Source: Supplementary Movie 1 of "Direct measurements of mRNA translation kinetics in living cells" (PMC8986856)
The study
The authors fluorescently label ribosomal subunits in live Escherichia coli and track single molecules to study how ribosomes find and translate mRNAs.

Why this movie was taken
It is an example of the tracking data. The cells carry HaloTag fused to L9, a protein of the large (50S) subunit, and only a small fraction is labelled with the dye JF549. The cells form a mini-colony on an agarose pad at 37 °C. Left: raw fluorescence; bright spots are labelled 50S subunits. Right: the same images with cell outlines (orange, segmented from phase contrast) and automatically detected trajectories, coloured by the diffusion state assigned by a hidden Markov model: bound to mRNA (dark blue, below 0.25 µm²/s) or free (light blue, above it). Trajectories are built in a cell only from the time when one spot remains there. Each 30 ms camera frame has a 3 ms laser pulse; playback is real time (33 frames per second). Scale bar 1 µm.

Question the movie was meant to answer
How do single 50S subunits move inside living cells over time, and does the way they move change?

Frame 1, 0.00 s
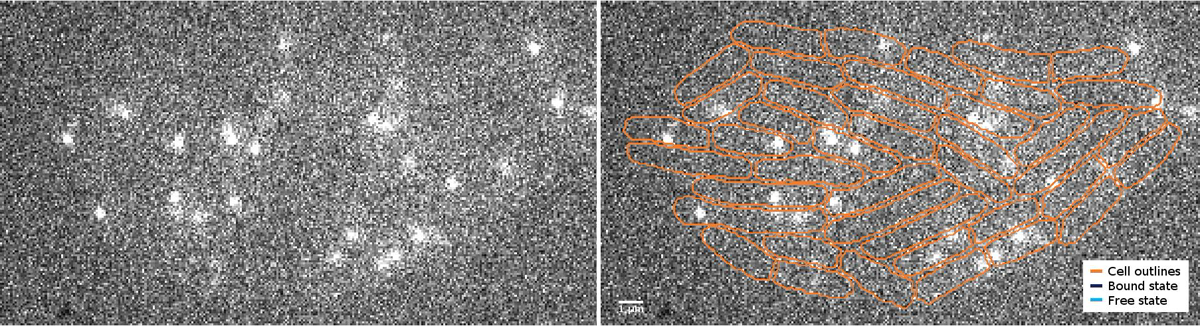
These *E. coli* cells, packed side by side in a growing mini-colony, are filled with ribosomes, typically tens of thousands per fast-growing cell. Each 50S subunit cycles between two conditions. While free, it diffuses through the cytoplasm. When a 30S subunit has initiated on an mRNA, the 50S joins it, forms peptide bonds until the stop codon, and is then released and recycled. A translating 50S is tied to an mRNA that often carries several ribosomes, so it should move far more slowly than a free one. Diffusion speed therefore serves as a proxy for mRNA binding, and the time between switches reports how long translation and the search for the next mRNA take.

At the start, about two dozen L9-HaloTag spots mark only a tiny fraction of the 50S pool. Some cells hold one spot, some appear to hold several close together, and many show none, though their unlabelled ribosomes are presumably just as active. The 3 ms pulse nearly freezes even a free subunit, so the broader spots probably reflect overlapping or out-of-focus molecules rather than fast movement. A single image cannot separate bound from free, and no trajectories are drawn yet; crowded cells must first bleach down to one molecule.

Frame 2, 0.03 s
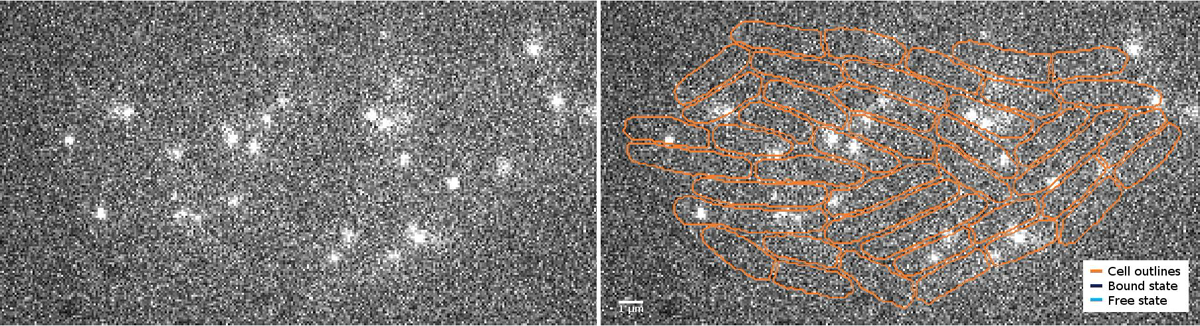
Over one 30 ms interval, most labelled 50S subunits barely move. The bright, isolated ones near the colony's edges stay in place, as expected if they are held on mRNA. One step cannot prove this: a particle diffusing at the 0.25 µm²/s cutoff moves about 0.17 µm per frame on average, and a free subunit will sometimes take a shorter step. Conversely, one spot near the colony's centre shifts by roughly 0.2 µm, which fits a free subunit but also a large step or localization error from a bound one.

That spot also sharpens, as does the hazy signal in a cell to its left, where two distinct spots now stand out. This supports the idea that broad spots are defocused or overlapping molecules, since subunits also diffuse in depth. Several other spots dim or vanish, including one of a close pair near the lower edge; bleaching, blinking and defocusing are all possible. No trajectories are drawn yet, so no bound–free switch can be read.

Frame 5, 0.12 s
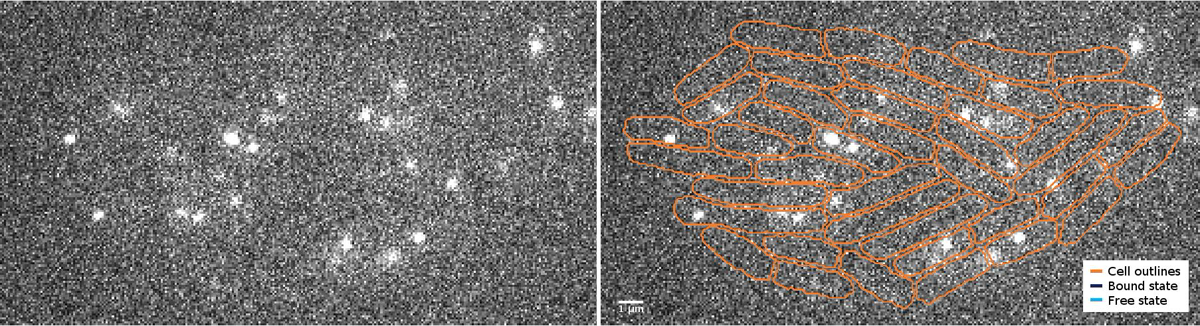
Over 0.09 s the labelled 50S subunits begin to sort by mobility, as expected of a pool split between translating and searching. Single spots in cells at the colony's left and right margins stay nearly in place over four exposures. A free molecule would rarely take that many short steps, so these are probably held on mRNA.

In a cell right of centre, another spot takes successive steps of roughly 0.2–0.25 µm, the last partly backwards: random diffusion, probably of a free subunit, though localization error inflates such steps. Near the lower edge, a spot jumps about 0.4 µm in the final 30 ms while sharpening, suggesting free movement or confusion with its neighbour.

Two spots near the centre converge into one brighter spot, most simply by optical overlap. In a left-hand cell, paired spots blur and then resharpen, which favours defocusing over bleaching. Such ambiguity explains why no trajectories are drawn yet; these readings remain by eye.

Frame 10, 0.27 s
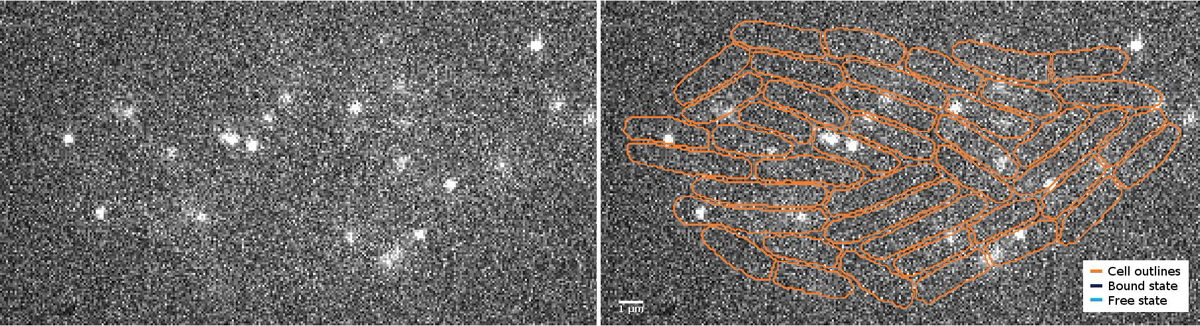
The slow 50S subunits stay slow, strengthening the case that many are translating. In cells at the left margin and right of centre, spots stay within about 0.2 µm for another 0.15 s, where a subunit diffusing at the cutoff would typically wander about 0.4 µm. The bright spot at the upper right edge is just as still but lies at or beyond the cell outline, so it may be stuck dye, not a bound ribosome.

The lower-edge subunit that seemed to jump now shifts only about 0.3 µm while dimming, weakening the case for free movement. In an upper-right cell, a spot apparently moves about 0.5 µm, then takes smaller steps; it may have bound mRNA, but a neighbour makes its identity uncertain.

The merged central spot lengthens again, supporting overlap. In a lower-left cell, paired spots merge, then leave one dim spot, through bleaching or defocusing. No trajectories are drawn yet.

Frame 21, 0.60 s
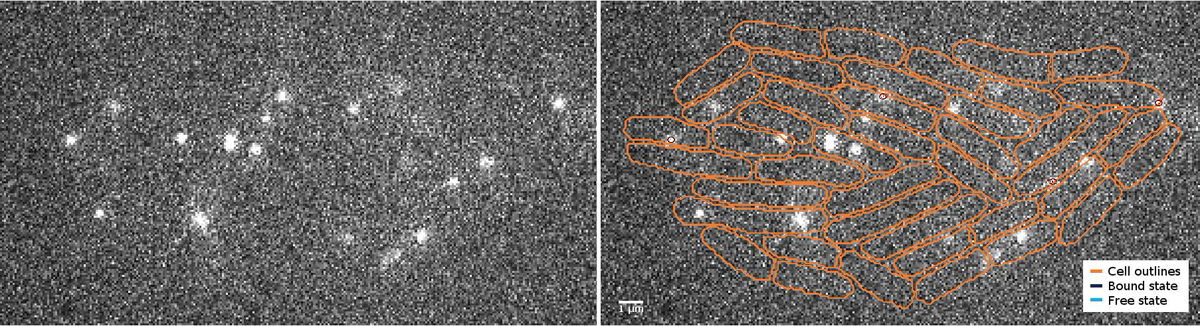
The mobile 50S subunit flagged earlier does not settle on an mRNA. It still shifts 0.2–0.4 µm between many successive sightings, blurs out of view around 0.48–0.51 s and returns about 0.4 µm away, so it is probably still searching.

A better candidate for capture lies in the right-hand part of the colony. A dim subunit there stays within about 0.3 µm until 0.24 s, shifts roughly 0.7 µm by 0.42 s, then holds within about 0.25 µm to 0.60 s, when diffusion at the cutoff would typically carry it about 0.4 µm. Its old place is left empty, so one molecule moving between two slow periods is the simplest reading. However, it is faint on the way and near a shared cell border, so one molecule fading while another comes into focus remains possible.

Subunits at the left and right margins, right of centre and near the lower edge hold their places for another third of a second, consistent with continued translation.

The lower-left spot brightens again, favouring defocusing or overlap over bleaching for its earlier dimming. The still spot at the upper-right edge disappears between 0.57 and 0.60 s, as expected if a single dye bleached, though a blink is possible. Small markers now appear on several spots, the first tracked detections, but no state-coloured path is visible yet.

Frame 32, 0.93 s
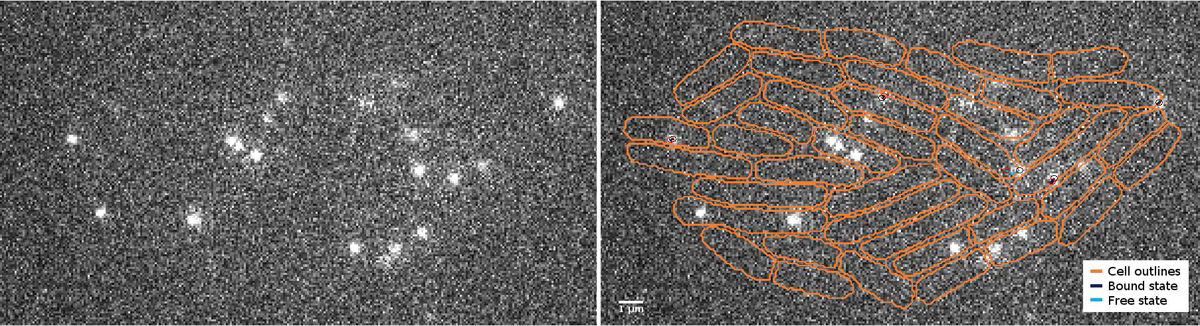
Searching and translating now appear side by side in neighbouring cells. Right of centre, a tracked 50S subunit stays within about 0.2 µm for the whole 0.33 s, and its small knot of track appears in the bound colour, supporting the reading that it is held on an mRNA. In the cell just to its left, a hazy signal comes and goes, then sharpens at 0.84 s about 0.6 µm from its last clear sighting and moves a further 0.5 µm by 0.93 s. The first free-state segment is drawn there, as expected for a subunit wandering through the cytoplasm and in depth.

The mobile subunit flagged earlier, in the cell above, moves about 0.7 µm between 0.78 and 0.84 s and then blurs, so any earlier pause there was brief and it is probably free. A different tracked subunit, at the pole of the cell on the colony's right margin, has kept its place within about 0.3 µm since the first frame, and is probably translating.

Left of centre, an isolated spot vanishes by 0.66 s without returning, probably through bleaching. The central cluster separates into several spots, supporting overlap.

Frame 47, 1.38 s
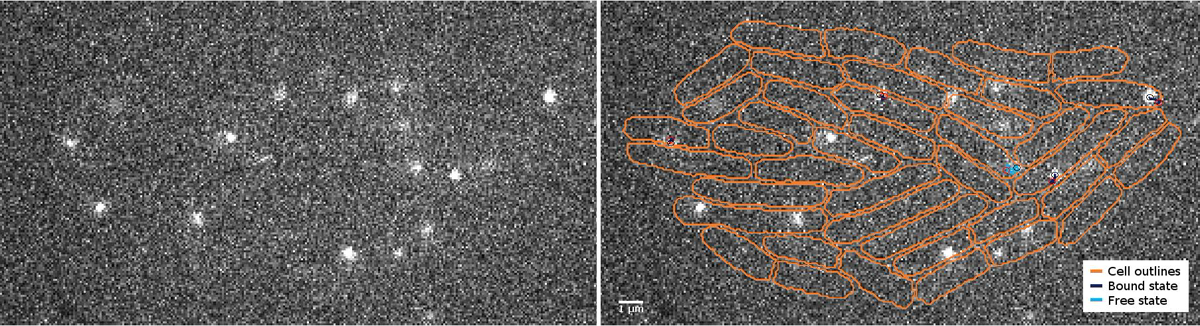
The tracked 50S subunits keep their modes of motion, and those drawn as bound are slow rather than fixed. The subunit at the colony's right margin, slow since the first frame, creeps about 0.5 µm over 0.45 s in small steps and gains bound-coloured track. An mRNA and its ribosomes diffuse too, so this still fits translation; in other work, ribosomes in polysomes diffuse at about 0.02 µm²/s, well above zero [PMC4488752]. Subunits at the left margin and right of centre stay within roughly 0.2–0.3 µm, while the neighbouring free-state molecule wanders back and forth over about 0.5 µm.

The untracked mobile subunit at upper centre lingers within about 0.4 µm for 0.15–0.2 s, then moves roughly 0.5 and 0.35 µm by successive sightings. It has paused and moved before, and at 16–17 amino acids per second [PMC9499511] such a pause allows only a few peptide bonds, so a lull in diffusion is more likely than release from an mRNA.

A molecule in the central cluster fades, through bleaching or defocusing; the thin streak there is probably a detector hit, not a moving ribosome.

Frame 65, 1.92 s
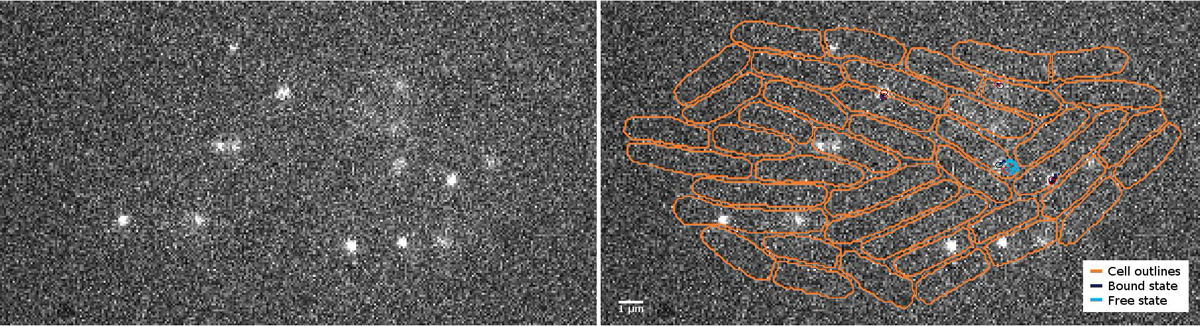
Two 50S subunits that had been slow since the first frame now start to move, the first good candidates for release from mRNA. In a lower-left cell, a subunit that kept within about 0.2 µm until roughly 1.3 s shifts away by 1.44 s and advances about 1 µm along the cell by 1.71 s; it then lingers within about 0.3 µm for the next 0.2 s. Near the lower edge, another that had held its place for about 1.3 s now takes steps of several tenths of a micrometre and goes in and out of focus. Both were followed almost without a gap and left their old places empty, so a swap is unlikely. Termination and recycling would explain this, and each earlier slow time of 1.3–1.4 s is only a minimum because binding began before the movie. Neither has a drawn track yet, as each shares its cell with another labelled molecule.

Two apparently translating subunits are lost without showing when translation ends: the left-margin one after 1.71 s and the right-margin one after 1.77 s. Both were still clear just before and do not reappear, so their dyes probably bleached while the ribosomes carried on.

Right of centre, the bound-state subunit drifts only about 0.25 µm in 0.54 s, while its free-state neighbour travels about 0.75 µm. Left of centre, one patch resolves into two molecules, which explains why that cell remains untracked.

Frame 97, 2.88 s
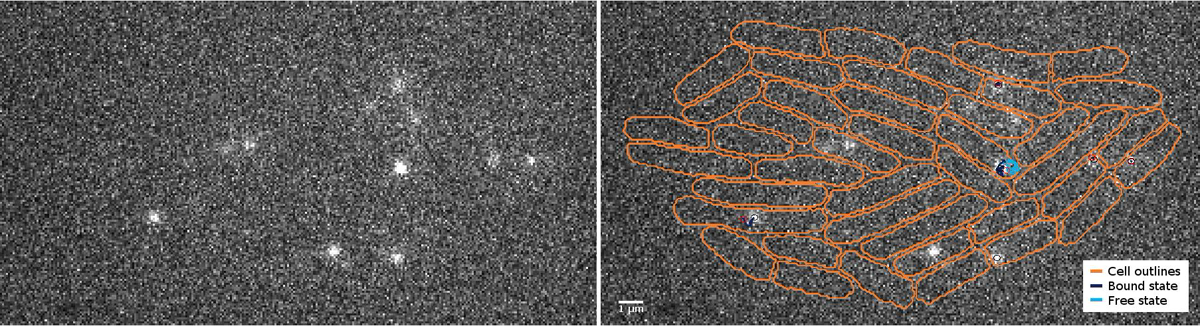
A 50S subunit that was searching right of centre may now have been captured by an mRNA. From about 2.07 s it stays within roughly 0.4 µm for 0.8 s, when diffusion at the cutoff would typically carry it about 0.9 µm, and its track now adds bound colour beside the earlier free loops. Binding a 30S-loaded mRNA would explain this, though the start codon itself is not resolved. It still moves clearly more than its bound neighbour, so a lightly loaded mRNA or confined diffusion near the cell end are also possible. That neighbour held its place from the first frame to 2.85 s, then vanished at full brightness, probably by bleaching rather than release.

Near the lower edge, the subunit that had started to move travels roughly 0.75 µm by 2.07 s and nearly as far again by 2.25 s, meeting its slower cellmate. One of the pair disappears after 2.85 s, and the survivor gains a detection marker.

In the lower-left cell, the mobile subunit advances about 1.3 µm along the cell, slowing after 2.34 s. Its cellmate goes dark by 2.55 s, and tracking begins with bound-coloured path, though earlier pauses there did not last.

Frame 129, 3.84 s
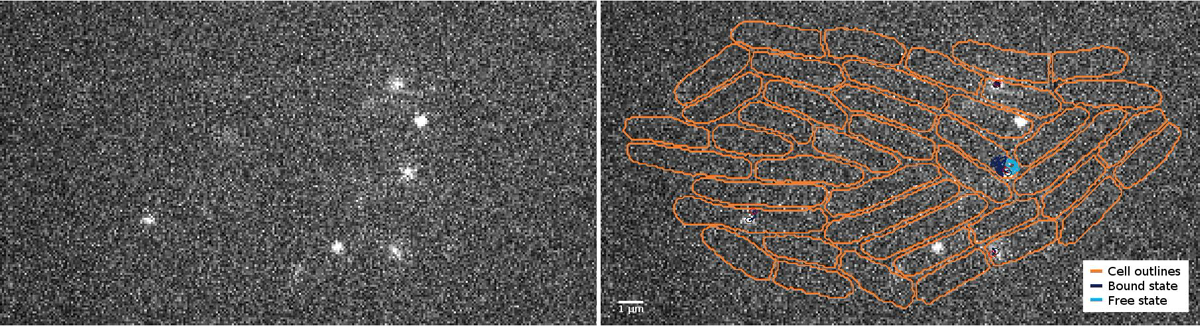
The clearest change from searching to translating so far occurs in the cell just above the tracked 50S subunit right of centre. A dim subunit there takes steps of 0.3–0.4 µm, shifting about 0.6 µm between 2.94 and 3.03 s, then stops near the cell's end and stays within 0.2 µm for the next 0.8 s, when diffusion at the cutoff would typically carry it about 0.9 µm. Its stopping place was empty before, which favours capture by an mRNA over a molecule that was there all along, although haze from another molecule in the cell remains. A lower-edge subunit, which had wandered until about 2.8 s, likewise stays within about 0.3 µm for some 0.9 s.

The tracked subunit itself is harder to read. It stays within about 0.5 µm until 3.51 s, then shifts about 0.6 µm by 3.69 s and nearly 0.7 µm by 3.84 s. A subunit at the cutoff would typically cover about 0.4 µm each time, so it may be free again, but only bound-coloured path is added throughout. Release is therefore not established, and movement of its mRNA is an alternative.

In the lower-left cell, free-state track appears by 3.21 s, weakening the earlier suggestion of capture there. Its path disappears as the molecule dims. The paired molecules left of centre repeatedly fade and return, favouring defocusing. Two subunits at the right go dark after 3.09 and 3.66 s, by bleaching or defocusing.

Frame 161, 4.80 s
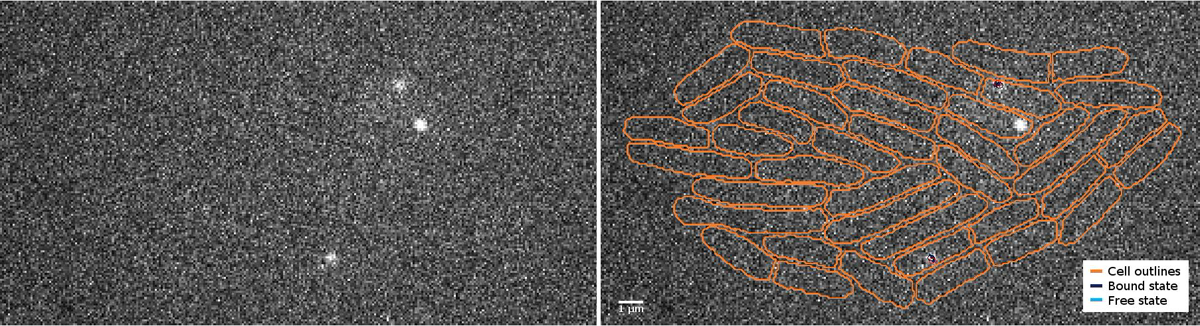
Photobleaching now limits what this colony can report: from about seven labelled 50S subunits, only three remain clear at 4.80 s, while translation by the unlabelled pool presumably goes on. The subunit right of centre is gone by 3.99 s along with its track, which was drawn as bound to the end although it had begun to take larger steps. Whether it was released can therefore be neither confirmed nor timed.

The bright subunit above it stays within about 0.2 µm, when diffusion at the cutoff would typically carry it 1 µm. Slow since about 3.05 s, it is a strong mRNA-bound candidate, though untracked, probably because of haze from another molecule in its cell. In the cell above that, a dimmer subunit with a small bound-coloured track also keeps its place, as it has since the start of the movie, so it may have been translating all along.

In the lower-left cell, a subunit shifts about 0.35 µm, slows and briefly gains bound-coloured track, then vanishes by 4.20 s while still bright, probably bleached. Near the lower edge, one subunit stays within about 0.3 µm until 4.47 s, then shifts and fades, so defocusing is also possible; in the neighbouring cell, a subunit gains a detection marker after a hazy molecule there disappears.

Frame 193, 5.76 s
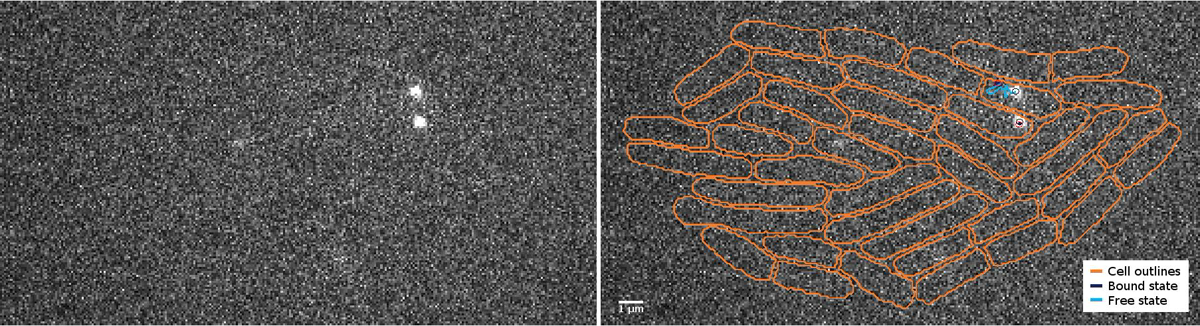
One 50S subunit appears to go from bound to free, the clearest candidate for release from mRNA so far. In the upper-right cell, the dim subunit that has kept its place since the start of the movie stays within about 0.2 µm until 5.34 s, with a small bound-coloured track; diffusion at the cutoff would typically have carried it about 0.7 µm since 4.80 s alone. It then shifts roughly 0.6 µm one way, 0.7 µm back and 0.4 µm farther, as free-state track appears. Ending translation would explain this. Its old place is empty once it moves, and it brightens as it leaves, most simply by coming into focus; some haze beside it means a swap with another molecule is not fully excluded. The slow period of about 5.3 s is a minimum, long enough for roughly 90 amino acids at 16–17 per second [PMC9499511].

Its bright neighbour holds within about 0.2 µm, now slow for some 2.7 s, which strengthens the bound reading. It gains a detection marker by 4.98 s.

The lower-edge subunit stays within about 0.3 µm until 5.61 s, then fades to faint haze and loses its track, through defocusing or bleaching. A faint signal reappears left of centre, so some molecules were probably out of focus rather than bleached.

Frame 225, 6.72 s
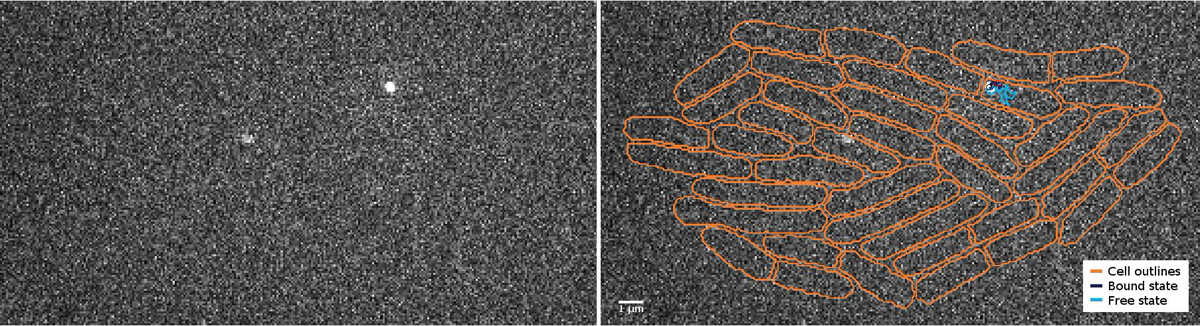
The upper-right 50S subunit, after a slow and then a searching period, may now have been recaptured by an mRNA. It is still moving freely at first, about 0.7 µm by 5.91 s, and free-state path keeps growing until about 6.0 s. It then creeps only about 0.5 µm in 0.7 s, when diffusion at the cutoff would typically carry it about 0.8 µm, and bound-coloured track appears beside the free loops. If so, its search since about 5.35 s lasted roughly 0.65 s. However, it has slowed near the cell's pole, where the envelope limits steps, so a chance lull is not excluded.

Its bright neighbour holds within about 0.1 µm until 6.12 s, then is gone by 6.15 s. It was slow for about 3 s, long enough for part of a protein's synthesis; the loss at full brightness suggests bleaching, not termination.

Near the lower edge, signal returns faintly at the same place from 5.97 to 6.57 s, so the earlier fading was probably defocusing. A molecule left of centre also flickers and brightens.

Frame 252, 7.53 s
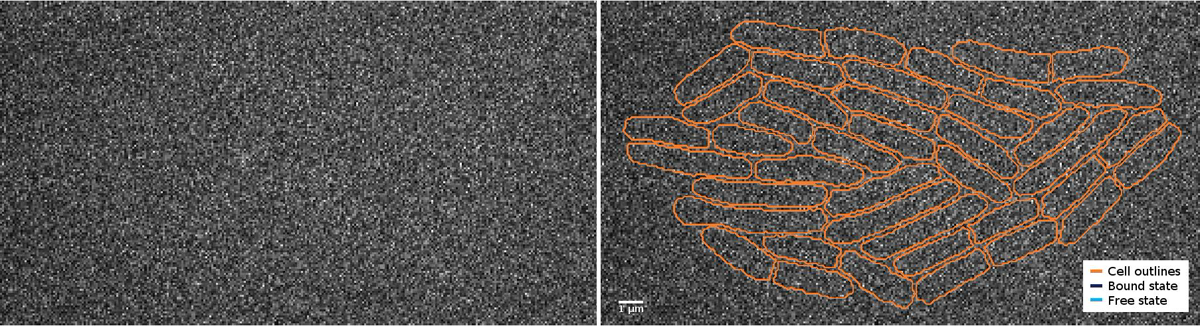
The probable recapture of the upper-right 50S subunit by an mRNA gains support. It stays within about 0.15 µm until 7.14 s, when diffusion at the cutoff would typically carry it about 0.65 µm, and has now been slow for over 1.1 s. A chance lull is less likely, although its place near the pole still limits movement. By 7.26 s it is gone along with its track, having been bright at the last sighting, so its dye probably bleached while the ribosome kept translating. Both of its slow periods are only minimum bound times, but this slow–free–slow sequence remains the movie's best candidate for the end of one round of translation, a search and the start of the next.

Left of centre, a dim subunit wanders about 0.5 µm, fading and returning before all but disappearing by 7.53 s. Defocusing or bleaching could explain that, and its motion is too ambiguous to call bound or free.

With no clear labelled 50S left, this colony's record effectively ends, though its unlabelled ribosomes presumably keep translating.

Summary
In these *E. coli* cells, each 50S subunit alternates between diffusing freely and translating on an mRNA, where it moves slowly. At 0.00 s about two dozen labelled subunits are visible, several sharing cells. By 0.27 s they differ in mobility: some stay within about 0.2 µm while others take larger steps. Bound-coloured and free-coloured tracks appear in neighbouring cells by 0.93 s. Near 1.4 s, two subunits that had been slow since the start, one in a lower-left cell and one near the lower edge, begin to move freely. Right of centre, one subunit stays slow until it vanishes after 2.85 s, while its free neighbour slows from about 2.07 s and is drawn as bound until it is lost after 3.9 s. In the cell above, a moving subunit stops at about 3.05 s and stays put for 3 s. In the upper-right cell, another is slow from the start until 5.34 s, wanders for about 0.65 s, then slows for about 1.2 s before vanishing by 7.26 s. Labelled molecules dwindle to three clear spots at 4.80 s and none at 7.53 s. Most bright ones probably bleached, while some dim ones drifted out of focus. The unlabelled ribosomes presumably kept translating.

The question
The movie answers it partly. Labelled 50S subunits move in two broad ways: slowly, within about 0.1–0.4 µm for up to 5 s, or in wandering steps of several tenths of a micrometre. At 1.92 s both states are drawn in neighbouring cells. Movement does change: slow to free in the lower-left and lower-edge cells (about 1.4 s), free to slow above the tracked pair (about 3.05 s), and slow to free to slow at upper right (5.34 and 6.0 s). The slowing right of centre (from 2.07 s) is less clear-cut. However, slow movement is only indirect evidence of mRNA binding, identities can be confused by haze or neighbours, and no slow period is seen from a clear start to a clear end. That is expected: the same approach led to an estimate of 10–17 s for an average translation cycle [PMC12297416], longer than this 7.5 s movie. A few tracks cannot give reliable translation or search times; those need many trajectories.

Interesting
First, subunits drawn as bound differ in mobility. The one right of centre at 2.07–3.51 s moves several times more than its bound neighbour, and another creeps about 0.5 µm in 0.45 s (0.93–1.38 s). Ribosome load or membrane attachment could set this; earlier tracking also found a wide range, from fast single subunits to slow polysomes that may be tethered [PMC12297416]. The difference is moderately certain, its cause very uncertain, and confined free diffusion could mimic the faster case. Two-colour tracking of a tagged mRNA and 50S would test it.

Second, several slow subunits sit near cell ends, including the bright one at 4.80 s. Ribosomes are known to be enriched outside the nucleoid [PMC4488752], so these may be translating there. Confidence is low to moderate, because there are few molecules and poles confine motion. Imaging a nucleoid marker and mapping bound positions against simulated diffusion inside the same outlines would test it.

Third, some mobile subunits pause for only 0.2–0.4 s, such as the lower-left one after 1.71 s, too briefly for a whole protein. They could be failed binding attempts or chance lulls. Confidence is low. Comparing short pauses with and without an initiation inhibitor such as kasugamycin, using many tracks, would test this.

